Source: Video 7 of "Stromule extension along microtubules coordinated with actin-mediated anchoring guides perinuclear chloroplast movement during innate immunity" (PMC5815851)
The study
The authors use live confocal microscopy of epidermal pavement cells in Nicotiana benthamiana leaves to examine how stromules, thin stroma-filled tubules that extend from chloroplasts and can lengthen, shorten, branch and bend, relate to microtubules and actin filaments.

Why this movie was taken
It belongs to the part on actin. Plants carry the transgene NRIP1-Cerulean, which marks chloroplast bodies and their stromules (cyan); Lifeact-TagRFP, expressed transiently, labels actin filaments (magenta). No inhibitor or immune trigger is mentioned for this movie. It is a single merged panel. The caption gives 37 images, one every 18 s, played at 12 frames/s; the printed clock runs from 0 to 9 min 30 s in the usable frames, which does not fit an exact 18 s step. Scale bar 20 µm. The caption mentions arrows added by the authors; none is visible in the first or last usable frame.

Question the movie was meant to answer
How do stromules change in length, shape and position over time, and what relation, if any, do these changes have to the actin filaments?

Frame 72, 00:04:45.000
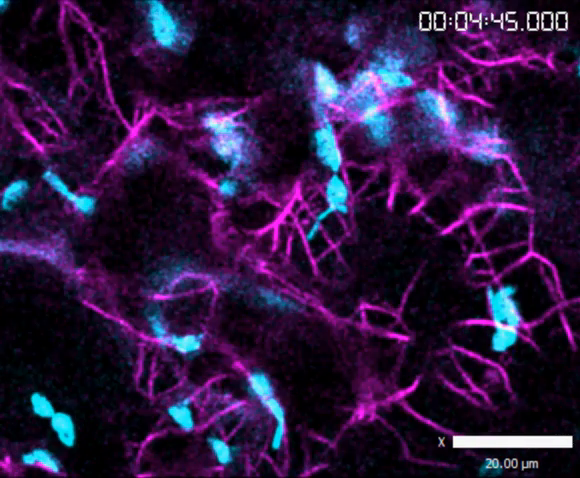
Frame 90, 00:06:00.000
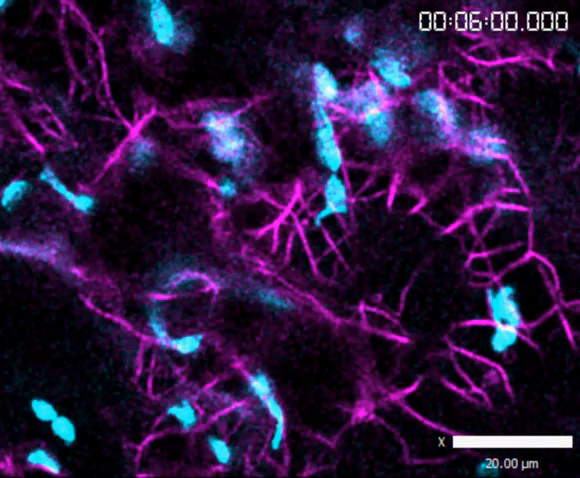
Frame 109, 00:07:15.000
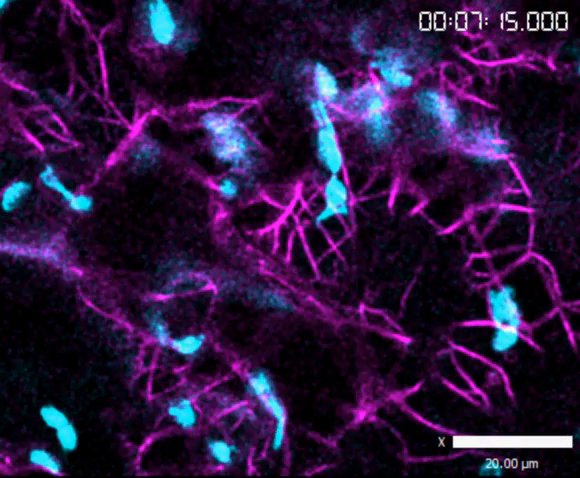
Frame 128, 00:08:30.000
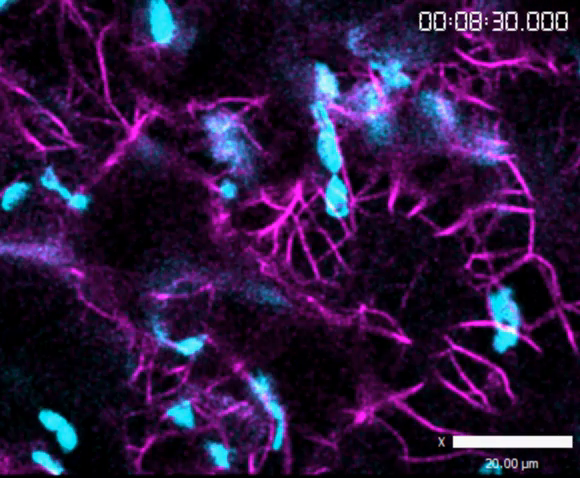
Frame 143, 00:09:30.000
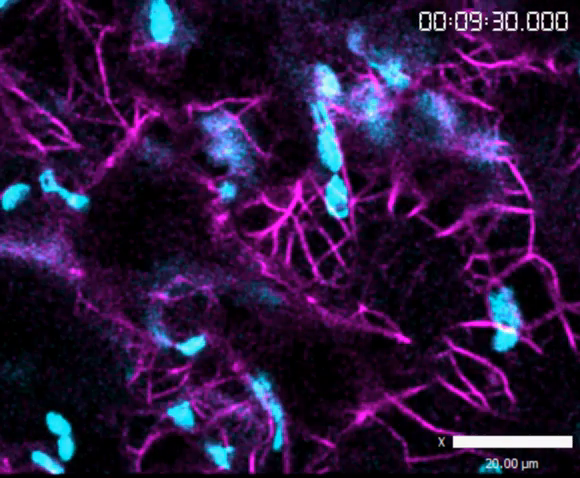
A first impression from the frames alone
Retraction leaves a hole poor in stromal marker at the former tube base. A slit between the broadening tube base and a side corner is followed, from about 8:00, by a round hole that lasts to the end. This could be a pocket of cytoplasm enclosed as the tube folds back and merges with the body, or a starch grain or other inclusion exposed by shape change or focus. If it is enclosure, retraction would involve fusion or tight apposition of envelope with envelope, rather than simple withdrawal (inference).

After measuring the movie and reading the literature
An existing chloroplast notch closes during tube retraction
In one chloroplast, as it pulled its thin tube back in, a notch that was already there became a dark spot ringed by chloroplast contents; this may be a pinched pocket of outside cell fluid, but a shift in focus is not excluded and nothing shows that membranes fused.

The test that this finding needs, a z-stack with cytosolic, envelope and chlorophyll markers, does not exist for this movie. What follows concerns one chloroplast and one event.

A stromule below the upper cluster shortens, pauses on actin and is absorbed. The first reader saw a slit at its base become a round, stroma-poor hole and asked whether retraction had enclosed cytoplasm.

The late spot is real: it is ringed by stroma in the last 7 of 39 distinct images. I measured how bright a wall must be crossed to leave the gap. The barrier was at most 35 grey levels up to frame 98, fluctuated from 11 to 63 while the tube base broadened, and was 51-107 afterwards. The last phase starts in the image step when the tube stump rounds up.

The history is wrong. A side lobe separated from the body by a notch is visible early and clear by frame 27-30, minutes before the tube shortens; the darkest point lies in the notch in 17 of 23 images from frame 30 to 113. The published stills of this event show the lobe too. Retraction did not create the gap; an edge notch became ringed about 1 um lower.

Continuity favours a pinched pocket over an exposed starch grain. Several measurements go the other way. The barrier is not monotonic and is weakest of the seven in the last image; the spot is no deeper than the earlier notch; ordinary texture in Video 6 can score 63. A left-hand chloroplast opens into a loop at almost the same time without visibly withdrawing a tube, which fits slow focus drift or general shape change. Actin image correlation excludes only a sudden jump. Cause, depth and contents are untested, and fusion has no support.

Nor is the pattern general: 1 of 5 full retractions I could look at ended with a newly ringed spot, and 0 of 4 other movies showed the sequence, though two were inspected only coarsely. Holes also occur without matching retraction: one beside an actin filament from the first images, others fading early.

The paper reports actin anchoring, actin-aligned grooves and a looped stromule after cytochalasin D, not this spot. The nearest known work shows plastids engulfing cytoplasm by 3D electron microscopy and warns that sections can mimic enclosure. Only the live timing is left as new.

Verdict: a real ringed spot from an existing notch; pocket by apposition favoured at about 55%, focus drift not excluded.

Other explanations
1) Focus or plane drift, or a tilted lobe overlying an open groove (about 28%). For: early brightening, blur-limited wall, weaker wall at the end, and the left chloroplast opening into a loop from about frame 118. Against: coincidence with the final retraction step; local actin-image correlation stays 0.95-0.97, which excludes a jump but not slow drift.
2) Starch grain, thylakoid-rich region or other inclusion (about 12%). For: lower-left chloroplasts have spots that fade by about frame 84 without a matching retraction; stroma-poor patches in Fig. 6-supp 1B. Against: it begins as an open edge notch.
3) Groove pressed by actin, as the paper documents. The right-hand hole lies beside a crossing filament from the first images. For the target the filament crosses below-left of the spot; a contribution is possible.
4) Envelope fusion sealing a pocket (3% or less): nothing supports it over touching.
5) Noise or compression: unlikely, as it lasts 7 distinct images.

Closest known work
Nearest: PMC4333807 (opened). Brassica embryogenic microspore plastids engulf cytoplasm, with open pockets, narrow channels and closed compartments in EM and 3D; it warns that single sections can mimic enclosure. Differs: different cell and stress, fixed material, no stromule retraction. Left as new: only the timing, in one live leaf chloroplast, of a notch becoming ringed at final stromule retraction.
PMC5815851 (source, opened): same chloroplast; loop attached to a body after actin disruption; actin grooves; no pocket described.
PMC9920391 (opened): stromules and chloroplasts enclose or invaginate cytoplasm in Bienertia and stressed Arabidopsis, by EM; cites older tobacco and tomato cases.
PMC4719081 (opened): stromules retract to beaks; non-green plastids form lobes, knobs and loops; starch appears as dark non-fluorescent regions; plastid fusion disputed.
PMC10726010 (opened): retraction when ER contact breaks; no hole in the passages read.
PMC9802074 (opened): nothing relevant in the passages found.

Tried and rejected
First segmentation: lost the chloroplast in most frames; table discarded, images kept. Automatic hole count: swamped by clock and label text and body texture; not used. Closure score on Video 6: jumped between body texture and the corner pocket (23-63), so no evidence of repetition, and it shows that the score's specificity is limited. Positive control: the obvious right-hand hole scores 93-173. Left chloroplast: loop appears late (11-35 to frame 114, then 23-93) without that chloroplast visibly withdrawing a tube, which counts against a retraction-specific reading. Literature searches listed no live report of pocket closure on stromule retraction; open papers only. All 40 calls are used, so no further test could be run.

